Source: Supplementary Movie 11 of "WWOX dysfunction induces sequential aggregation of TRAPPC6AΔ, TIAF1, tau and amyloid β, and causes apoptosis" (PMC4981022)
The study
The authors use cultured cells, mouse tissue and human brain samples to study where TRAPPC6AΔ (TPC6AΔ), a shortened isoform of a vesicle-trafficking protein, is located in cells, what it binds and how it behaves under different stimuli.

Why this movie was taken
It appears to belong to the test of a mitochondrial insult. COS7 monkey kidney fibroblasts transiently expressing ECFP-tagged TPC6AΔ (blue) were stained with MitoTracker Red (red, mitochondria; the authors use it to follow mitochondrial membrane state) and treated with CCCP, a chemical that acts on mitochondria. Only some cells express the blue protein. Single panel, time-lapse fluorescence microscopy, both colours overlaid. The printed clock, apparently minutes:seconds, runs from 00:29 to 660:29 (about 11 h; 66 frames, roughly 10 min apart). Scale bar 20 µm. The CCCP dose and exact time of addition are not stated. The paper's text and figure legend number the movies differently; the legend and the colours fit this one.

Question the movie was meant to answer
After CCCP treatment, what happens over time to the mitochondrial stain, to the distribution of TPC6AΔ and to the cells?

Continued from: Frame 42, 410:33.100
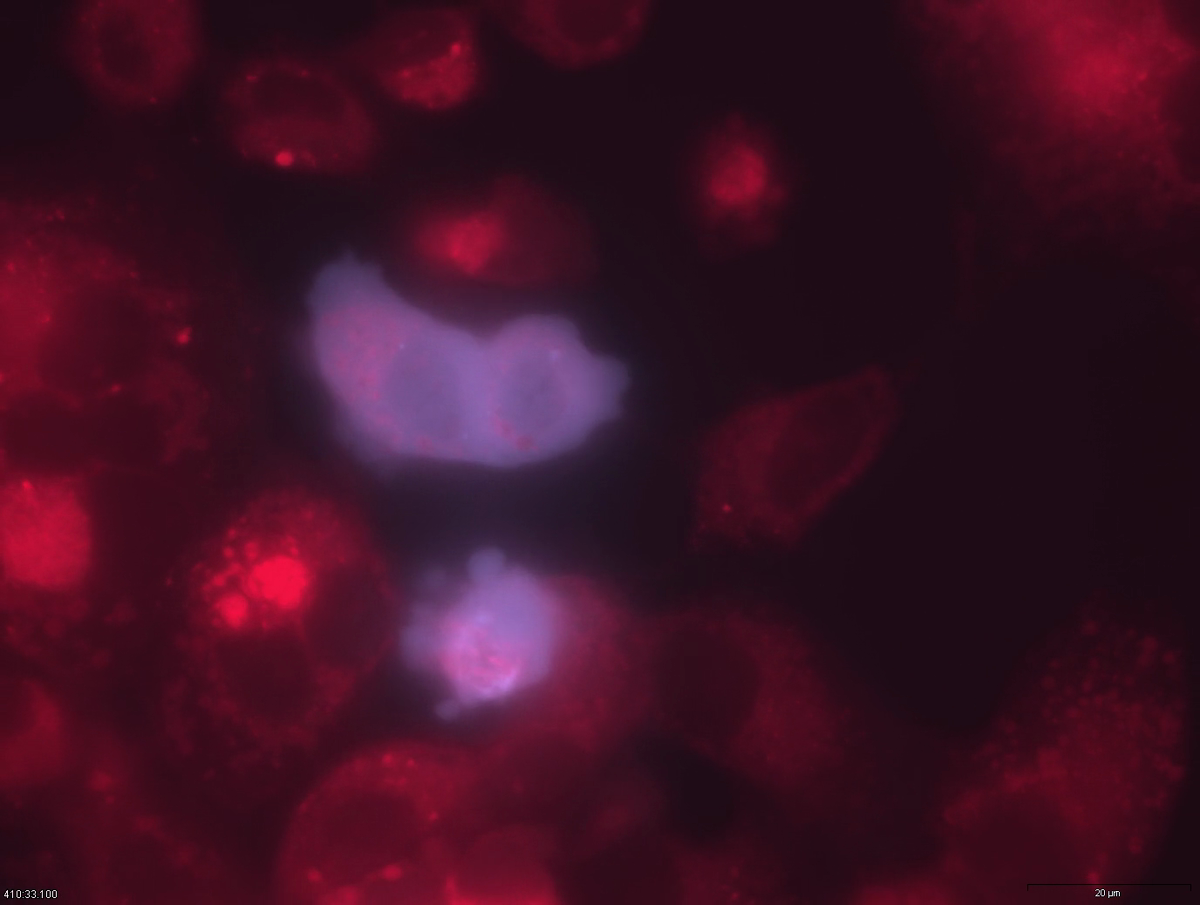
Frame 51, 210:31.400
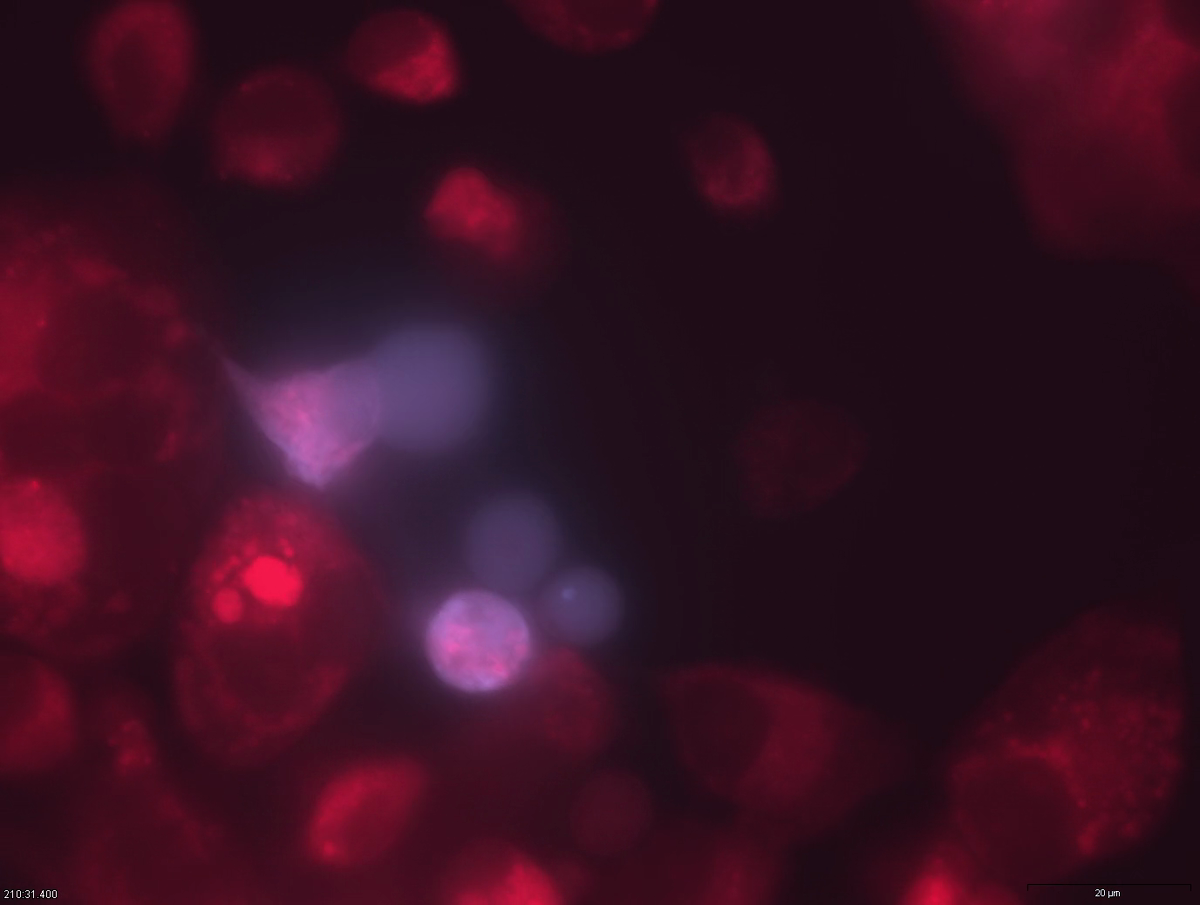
The expressing cells move from small blebs to large balloons, probably as weakened cortex lets pressure and water swell the membrane, so injury now looks advanced. The clock restarted after 420 minutes and steps by about 30, so this interval exceeds three hours; the cells barely differ across the restart, so the gap was probably short.

The left-hand cell's outer bleb swells by 90 minutes after restart and is largely gone by 120–150. The right-hand cell loses its nuclear outline and bulges into a smooth sphere beside its contracted, still-tethered partner. The compact cell's knobs give way to shifting balloons, ending as a small round body with two spheres, perhaps shed or still attached. The spheres hold ECFP-TPC6AΔ but little MitoTracker, which concentrates in the bodies, supporting separation of cytosol from mitochondria. Persisting ECFP argues against complete rupture. Ballooning fits late apoptosis or ATP-depletion necrosis.

Untransfected cells also bleb and swell. The one to the upper right keeps its lobes until about 90 minutes, swells into a broad faint skirt at 120–150, then loses it by 180. The cell above the pair carries a smooth, dye-poor bulge beside its dense cap, and below the compact cell a dye-poor lobe rounds into a sphere about 9 µm across by 180. The spindle-shaped cell loses about half its MitoTracker between 30 and 90 and most of it by 210, shrinking to a faint disc, probably as it dies and spills dye.

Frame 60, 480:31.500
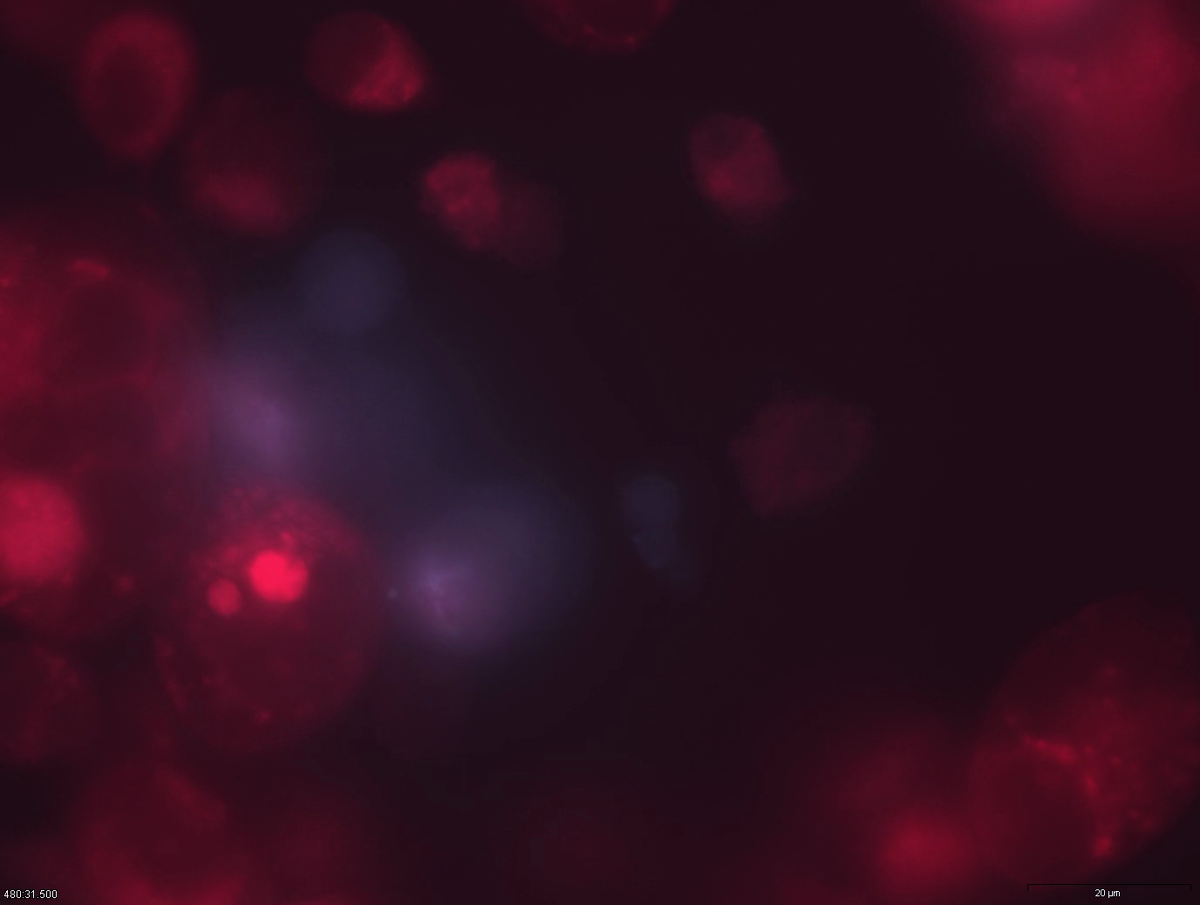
The expressing cells now probably lose membrane integrity and spill their cytosol, the lytic end of either late apoptosis or ATP-depletion necrosis. By 270 minutes a single larger balloon has replaced the compact cell's two, perhaps by fusion. It drifts from the body, so it is shed or loosely tethered, then fades between 330 and 390 and ends as a crumpled scrap, as expected if it burst. The right-hand cell's balloon swells until about 330, then collapses into haze over the same hour; another sphere appears above the pair by 330 and dims slowly. The compact body meanwhile inflates a new dim balloon from 330, which is larger by 420.

When the compact body is sharp again at 330–390, its ECFP is about a third weaker than at 240 and granular, supporting leakage of soluble TPC6AΔ. The contracted left-hand body turns clumpy in ECFP as well. The remaining granules could be aggregates, organelle-bound protein or trapped cytoplasm. Later blur suggests lifting or defocus, as in the lower untransfected cells.

Untransfected cells balloon too. A dye-poor sphere among those below the compact cell grows from about 11 µm at 240 to about 14 µm by 360–420, then is gone by 450, either burst or floated off, and a neighbour swells a large faint dome from 330. Others keep their outlines and dye. The spindle cell's faint disc persists unchanged. Ballooning therefore does not need TPC6AΔ, and three expressing cells cannot show that it hastens death; transfection stress or ECFP illumination could contribute.

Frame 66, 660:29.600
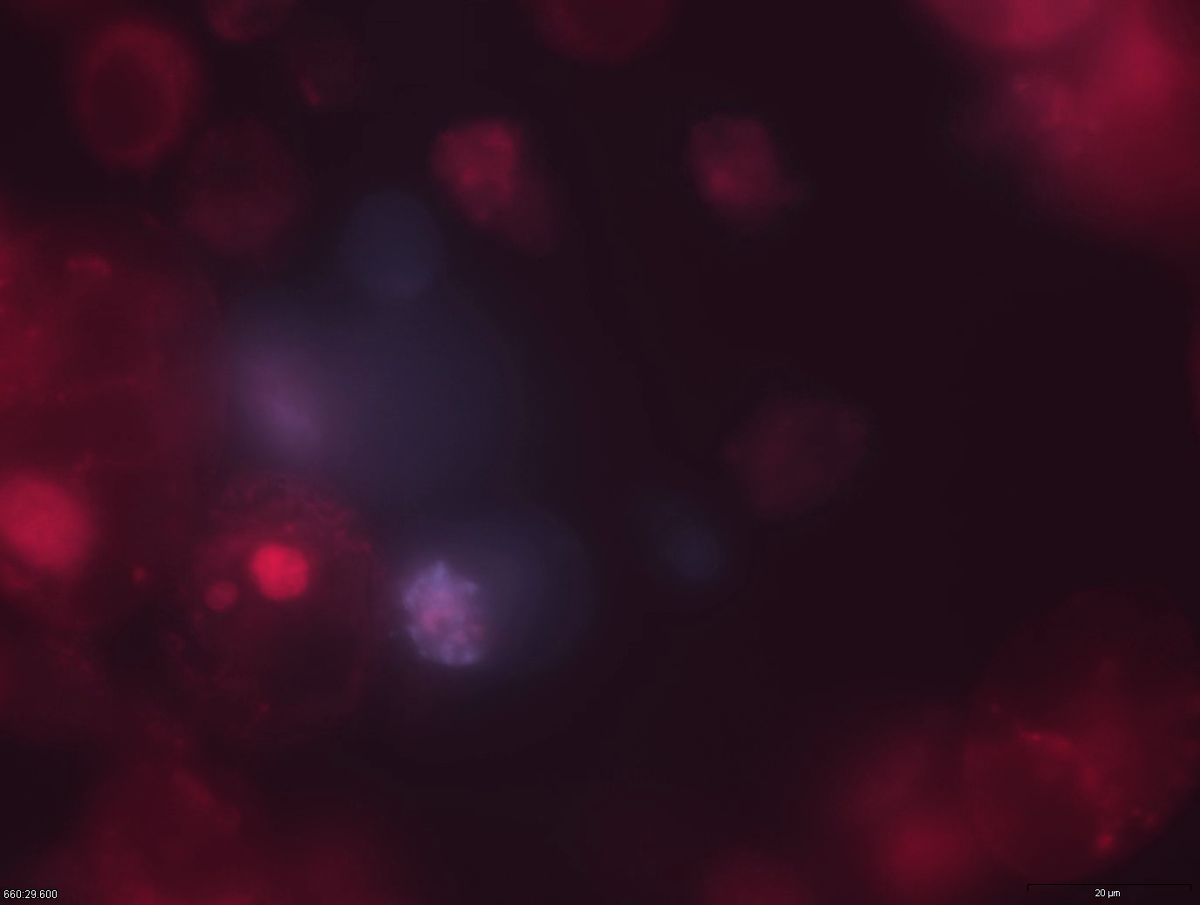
The expressing cells are now mostly remnants, with no sign of recovery. The compact body is sharp again from 570 minutes as a knobbly, shrunken mass. Its ECFP-TPC6AΔ is clumped, mostly at the rim and knobs, while MitoTracker-rich granules lie largely inside, and the two patterns neither match nor clearly avoid each other. This supports a retained fraction in aggregates, membranes or trapped cytoplasm more than recruitment to mitochondria, though overlap cannot be excluded in so thick a body. A faint, smooth-edged ECFP disc still adjoins it, probably an attached balloon, so membrane failure may be incomplete. The shed scrap tumbles and fades, and the sphere above the pair drifts and dims. A small sphere near the pair is distinct only at 630, either a transient bleb or a passing vesicle.

Untransfected cells deteriorate too. The one above the pair keeps a smooth, dye-poor lobe beside its granular, shrunken body, much like the compact expressing cell. One near the top leaves its place by about 540, probably by detaching, and the cell holding saturated bodies loses surrounding granules and outline. Late dye loss now probably reflects dying cells and bleaching as well as depolarisation.

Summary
COS7 mitochondria use a proton gradient to make ATP and retain MitoTracker, and CCCP dissipates that gradient. Dye loss came first: mitochondria, already fragmented at 0 min, dimmed within 10–20 min, and by 50 min most bright dots had become faint haze. ECFP-TPC6AΔ, at first richer in the nuclei, evened out with the cytoplasm over the first 4–5 h. Expressing cells retracted, with the left-hand tail withdrawn by 80–100 min and the compact cell separated by 200. Untransfected neighbours contracted by 320. Failing adhesion, continued contraction and ATP shortage probably combined. An untransfected cell blebbed from about 310–350 min, and the compact expressing cell by 350–400.

The clock restarted after 420 min with roughly 30-min steps, so the recording probably spans about 18 h rather than 11; the cells barely differ across the restart, so the gap was probably short. After restart, expressing cells formed large balloons by 210 min; several collapsed or faded between 330 and 390, consistent with membrane failure. Untransfected cells also blebbed, and some formed dye-poor spheres and bulges. By 660, the expressing cells were mostly remnants, while many untransfected cells had shrunk, dimmed or blurred. No recovery was visible.

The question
The movie answers this partly. MitoTracker fell early in expressing and untransfected cells (0–50 min), consistent with depolarisation, but bleaching, dye binding, saturation and focus prevent a firm measure of potential. TPC6AΔ did not clearly move to mitochondria; in the compact cell it lay between them while the cell was intact. Its nuclear excess fell from about 1.7 times the cytoplasmic level to 1.0 in that cell, and from 1.2–1.3 to 1.0 in the pair, by 320 min. The cytoplasmic level rose while the nuclear level stayed nearly constant, so thickening during contraction may explain much of it. Later the protein filled balloons (restarted clock 210) and remained as clumps in the shrunken bodies (240–660). Cells retracted, rounded, blebbed and ballooned with or without TPC6AΔ; the expressing cells probably lysed. Without a pre-treatment frame, vehicle control or death marker, the movie cannot prove that CCCP caused these changes, define the death pathway or show that TPC6AΔ altered it.

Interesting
Balloons contain ECFP-TPC6AΔ but little MitoTracker, so soluble protein probably enters them while mitochondria stay with the contracted body. I am fairly confident of the separation, less so of its cause. Faint dye-poor blebs and spheres on untransfected cells suggest a general injury response. Compare ECFP alone with TPC6AΔ, adding a membrane dye, propidium iodide, and caspase or ROCK inhibitors.

TPC6AΔ lost its nuclear excess as cells contracted. This could be optical thickening, or weaker nuclear retention as energy failed. Confidence is high in the shift, low in its cause; confocal sections and an ECFP-only control would decide.

After the compact cell lost much of its ECFP, a clumped fraction remained. It could be aggregated or membrane-bound TPC6AΔ, or cytosol trapped in a knobbly corpse. Confidence is low to moderate; test with ECFP alone, FRAP and detergent fractionation.

One untransfected cell's jagged dye mass became smooth, round bodies that stayed bright to the end. They could be swollen mitochondria, or lysosomes or autophagic vacuoles that collected dye. Their persistence is clear, their identity is not; LAMP1, LC3 and TOM20 staining with electron microscopy would distinguish these.

